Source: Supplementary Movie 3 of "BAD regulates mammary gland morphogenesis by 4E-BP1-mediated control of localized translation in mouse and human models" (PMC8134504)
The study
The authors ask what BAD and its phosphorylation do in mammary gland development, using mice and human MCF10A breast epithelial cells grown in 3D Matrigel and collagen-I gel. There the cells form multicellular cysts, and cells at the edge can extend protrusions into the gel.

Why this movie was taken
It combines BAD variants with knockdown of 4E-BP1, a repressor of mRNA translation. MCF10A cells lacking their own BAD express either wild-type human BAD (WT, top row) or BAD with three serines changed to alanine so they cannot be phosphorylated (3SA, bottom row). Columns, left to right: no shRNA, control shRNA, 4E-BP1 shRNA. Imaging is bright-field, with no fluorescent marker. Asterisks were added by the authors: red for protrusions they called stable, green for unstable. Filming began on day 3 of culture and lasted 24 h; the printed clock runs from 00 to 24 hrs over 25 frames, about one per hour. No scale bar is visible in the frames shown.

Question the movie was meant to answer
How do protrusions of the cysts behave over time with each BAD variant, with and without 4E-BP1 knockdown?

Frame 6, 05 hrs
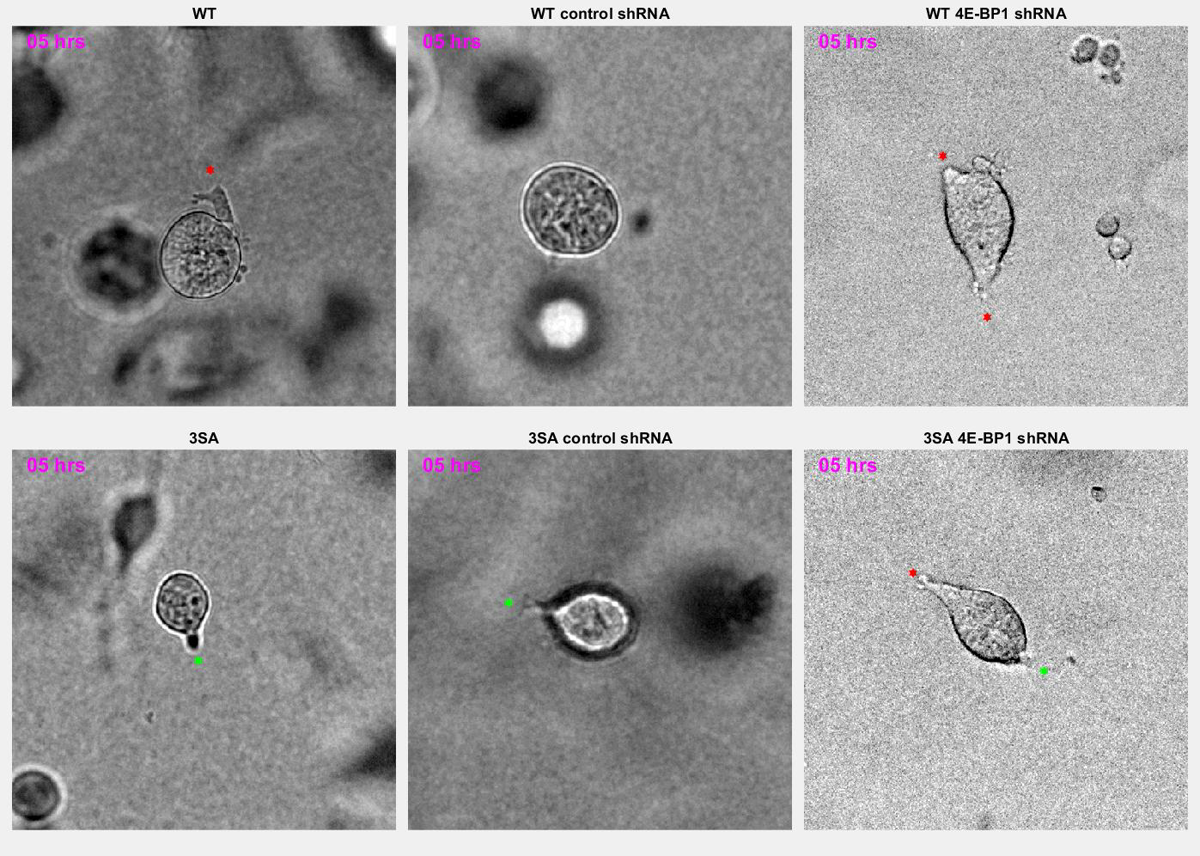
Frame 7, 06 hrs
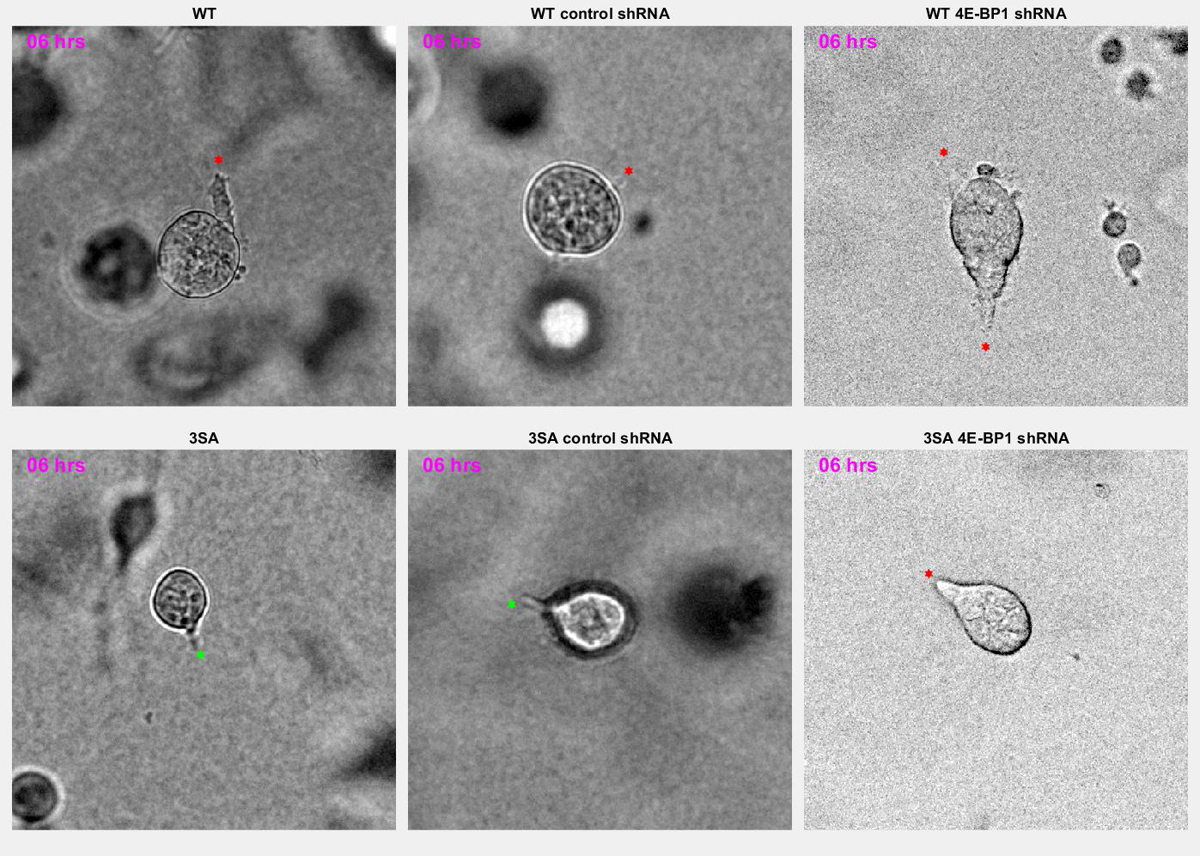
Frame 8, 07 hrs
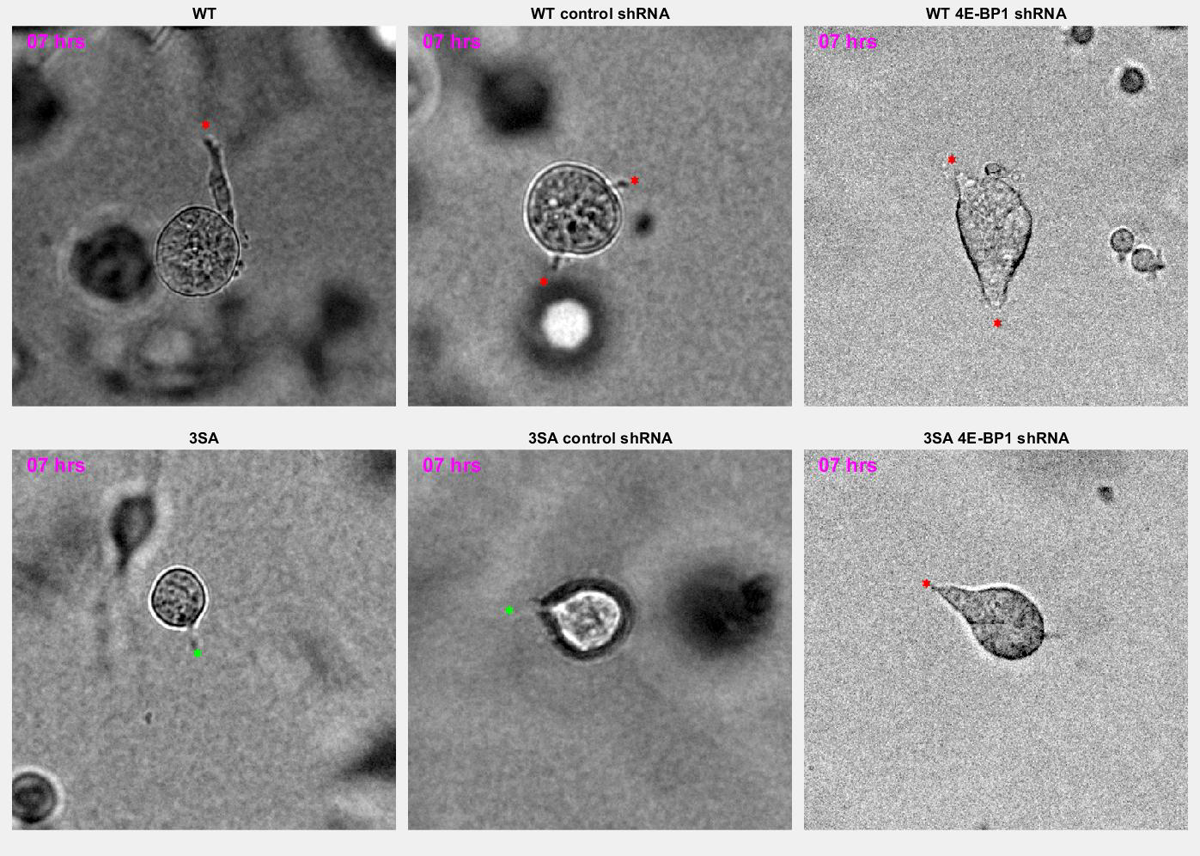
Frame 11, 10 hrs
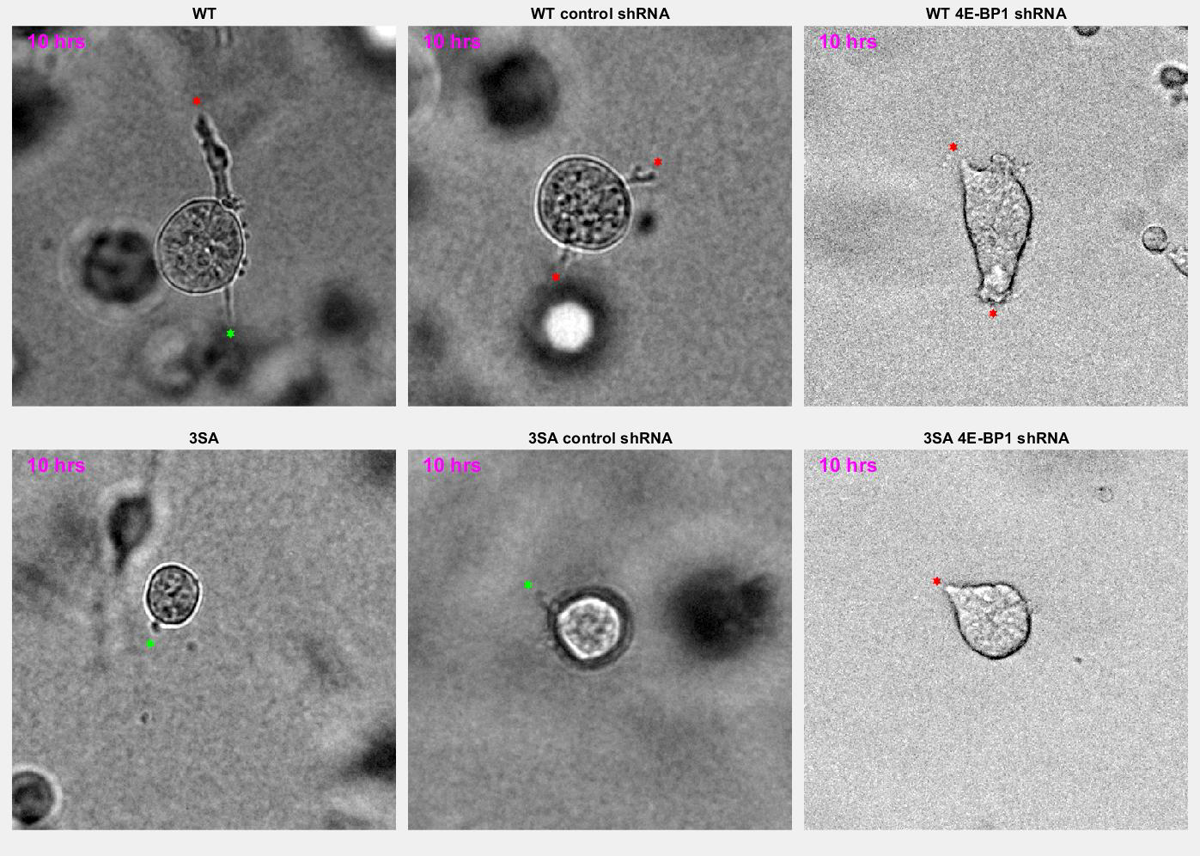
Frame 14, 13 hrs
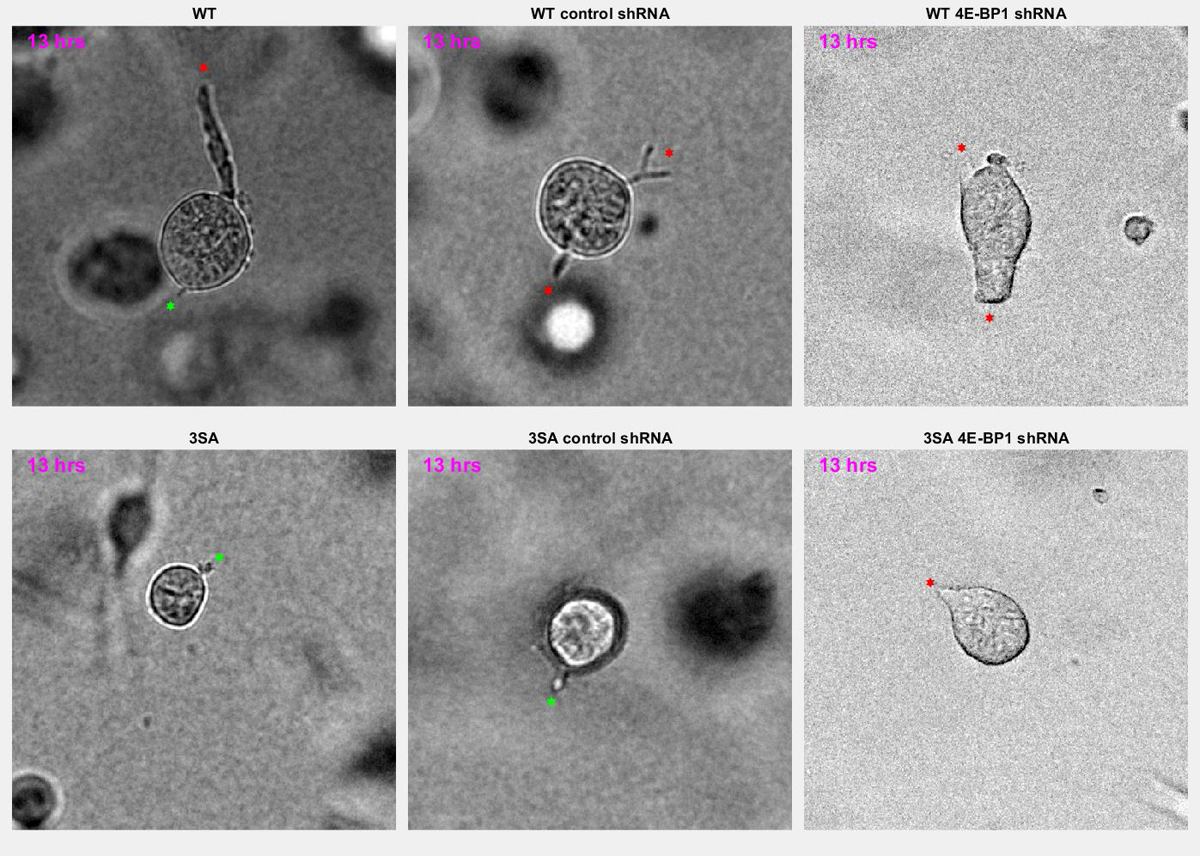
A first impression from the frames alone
The WT cyst itself moves toward its long process, as if the process pulls it. Frames: at 00 hrs the WT cyst and its blurred neighbour are level. By 10 hrs the cyst sits slightly toward its long process, and by 24 hrs it is displaced by about 0.4 of a cyst diameter in that direction, while the neighbour keeps its place in the field. Much of the shift comes after about 16 hrs, when the nucleus-like body is in the process, and the short opposite stub disappears by 22 hrs as the cyst moves away from it. The WT control also seems to shift, by less, toward its longer process late in the movie. Inference: a durable process may be load-bearing and haul the whole cyst, and loss of opposite protrusions could be partly mechanical. The notes treat the cyst as stationary. Alternative: the cyst enlarges by about a quarter, which moves its centre slightly if growth is one-sided.

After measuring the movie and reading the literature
Breast cell cyst shifts toward its long process
One normal breast-cell cyst moved about a quarter of its width toward its long arm while the arm was growing, but only 2 of 6 such cysts clearly did so and mutant cysts without lasting arms moved just as far, so pulling by the arm is not shown.

In this movie a cyst of human breast epithelial cells carrying normal BAD grows one long, lasting process upward. The first reader thought the process hauls the cyst, mostly late, leaving a small opposite stub behind. No test of force is possible here, and the comparison across cysts does not support pulling as a general rule: 2 of 6 normal-BAD cysts clearly moved along their net process direction, and cysts with mutant BAD (3SA) moved as far in total (p=0.93, 6 against 5).

In the named cyst the movement is real, but smaller and earlier than described. Outlining it in every frame shows the centre rising 31 px while the radius grows from about 42 to 50 px. The background moves too, from 4 px down to 8 px up depending on the object. After subtracting its mean, the cyst has moved about 24 px, a quarter of its diameter. Growth does not explain it: the trailing edge advanced about 17 px, whereas growth alone would shift the centre by 7 px.

Four fifths of the corrected shift is finished by 14-16 h, while the process extends; the cyst then pauses to about 20 h. Much of the apparent late motion is shared with the background, so the nucleus-like bulge does not mark the start of movement. The stub is not stranded: its tip withdraws into the cyst. Hourly cyst steps follow neither process length (r=0.14) nor process extension (r at most 0.34 at any lag).

Among other cysts, the z-VAD-treated WT cyst moves about 11 px toward a new process and becomes teardrop-shaped, then partly relaxes. WT control, WT in Movie 2 and WT with ABT-737 do not move along their net process direction; Movie 1 WT is ambiguous. Of four cysts with strongly one-sided protrusions, three moved along them, one of these 3SA; that grouping was made afterwards and is only a lead.

The sensible reading, as inference, is ordinary joint advance of a cyst and one dominant adhesive process, with traction possible but untested. The source paper plots protrusion length and lifetime and speaks of traction and collective migration, but I found no cyst displacement in the passages and figures read. MCF10A cells moving where protrusions probed, and pulling collagen, is already published, as is tension in mammary branches. What remains is one measured example.

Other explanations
1. Undirected wandering or gel creep that happens to line up. For: 5 of 5 measured 3SA cysts also move, by 0.04-0.23 diameter (mean over references), and 3SA in Movie 2 moves 0.23 nearly at right angles to its protrusions; references disagree within panels; WT and 3SA magnitudes overlap, p=0.93. Against: timing and direction in this cyst, and the z-VAD case. About 35%.

2. One-sided growth. For: radius up 18%. Against: growth explains at most about 7 of 24 px. A contributor; as full cause under 10%.

3. Stage drift. For: a few px overall and perhaps half the late raw movement. Against: every reference leaves at least 18.7 px. As full cause under 5%.

4. Pushing by the gel or neighbour. Not testable; the neighbour lies sideways to the movement. Under 10%.

5. Stub lost because the cyst moves away. Contradicted: its tip goes to the cyst rather than staying put.

Chances are rough and these causes can combine.

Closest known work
Nearest: PMC3972096 (opened). MCF10A in collagen with Matrigel; 'Cells were observed moving in directions initially probed by protrusions, indicating that ECM adhesions drive cells forward', and cells appear to pull collagen fibres. Same cells, same idea. Left as new: a measured shift of one day-3 multicellular cyst toward one process, without force data.

PMC8115695 (opened): human mammary organoid branches build tension and pull collagen toward themselves in back-and-forth motion; cutting the gel ahead makes the branch relax toward the organoid body. Same mechanism class with force tests; passages read do not report body translation.

PMC12714399 (opened): MDCK cysts with HGF, protrusions, matrix deformation, and migration maps of cyst displacement. Same protrusion-matrix link, different cells.

PMC8394122 and PMC8070162 (search abstracts only): traction from MCF10A acini.

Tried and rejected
A circle search and texture-mask segmentation mis-sized the cyst or leaked into the process; replaced by a closed polar outline plus robust circle, checked visually. Template matching of references hit its search limits, so dark-body centroids were used; three bright references were dropped as unstable or near the border. A first run on other panels returned nothing and was rerun. WT control was first counted as a repeat because it ends 15-18 px toward its upper process by two references; a third reference leaves almost nothing, and along its net process direction it scores 0.01 diameter, so it is no longer counted. Movie 1 WT references disagree (-0.02 to 0.17). Circle fits of teardrop cysts are biased toward the neck. 3SA ABT-737 had no usable reference; the two 4E-BP1 shRNA cysts were not tracked because they are not round.

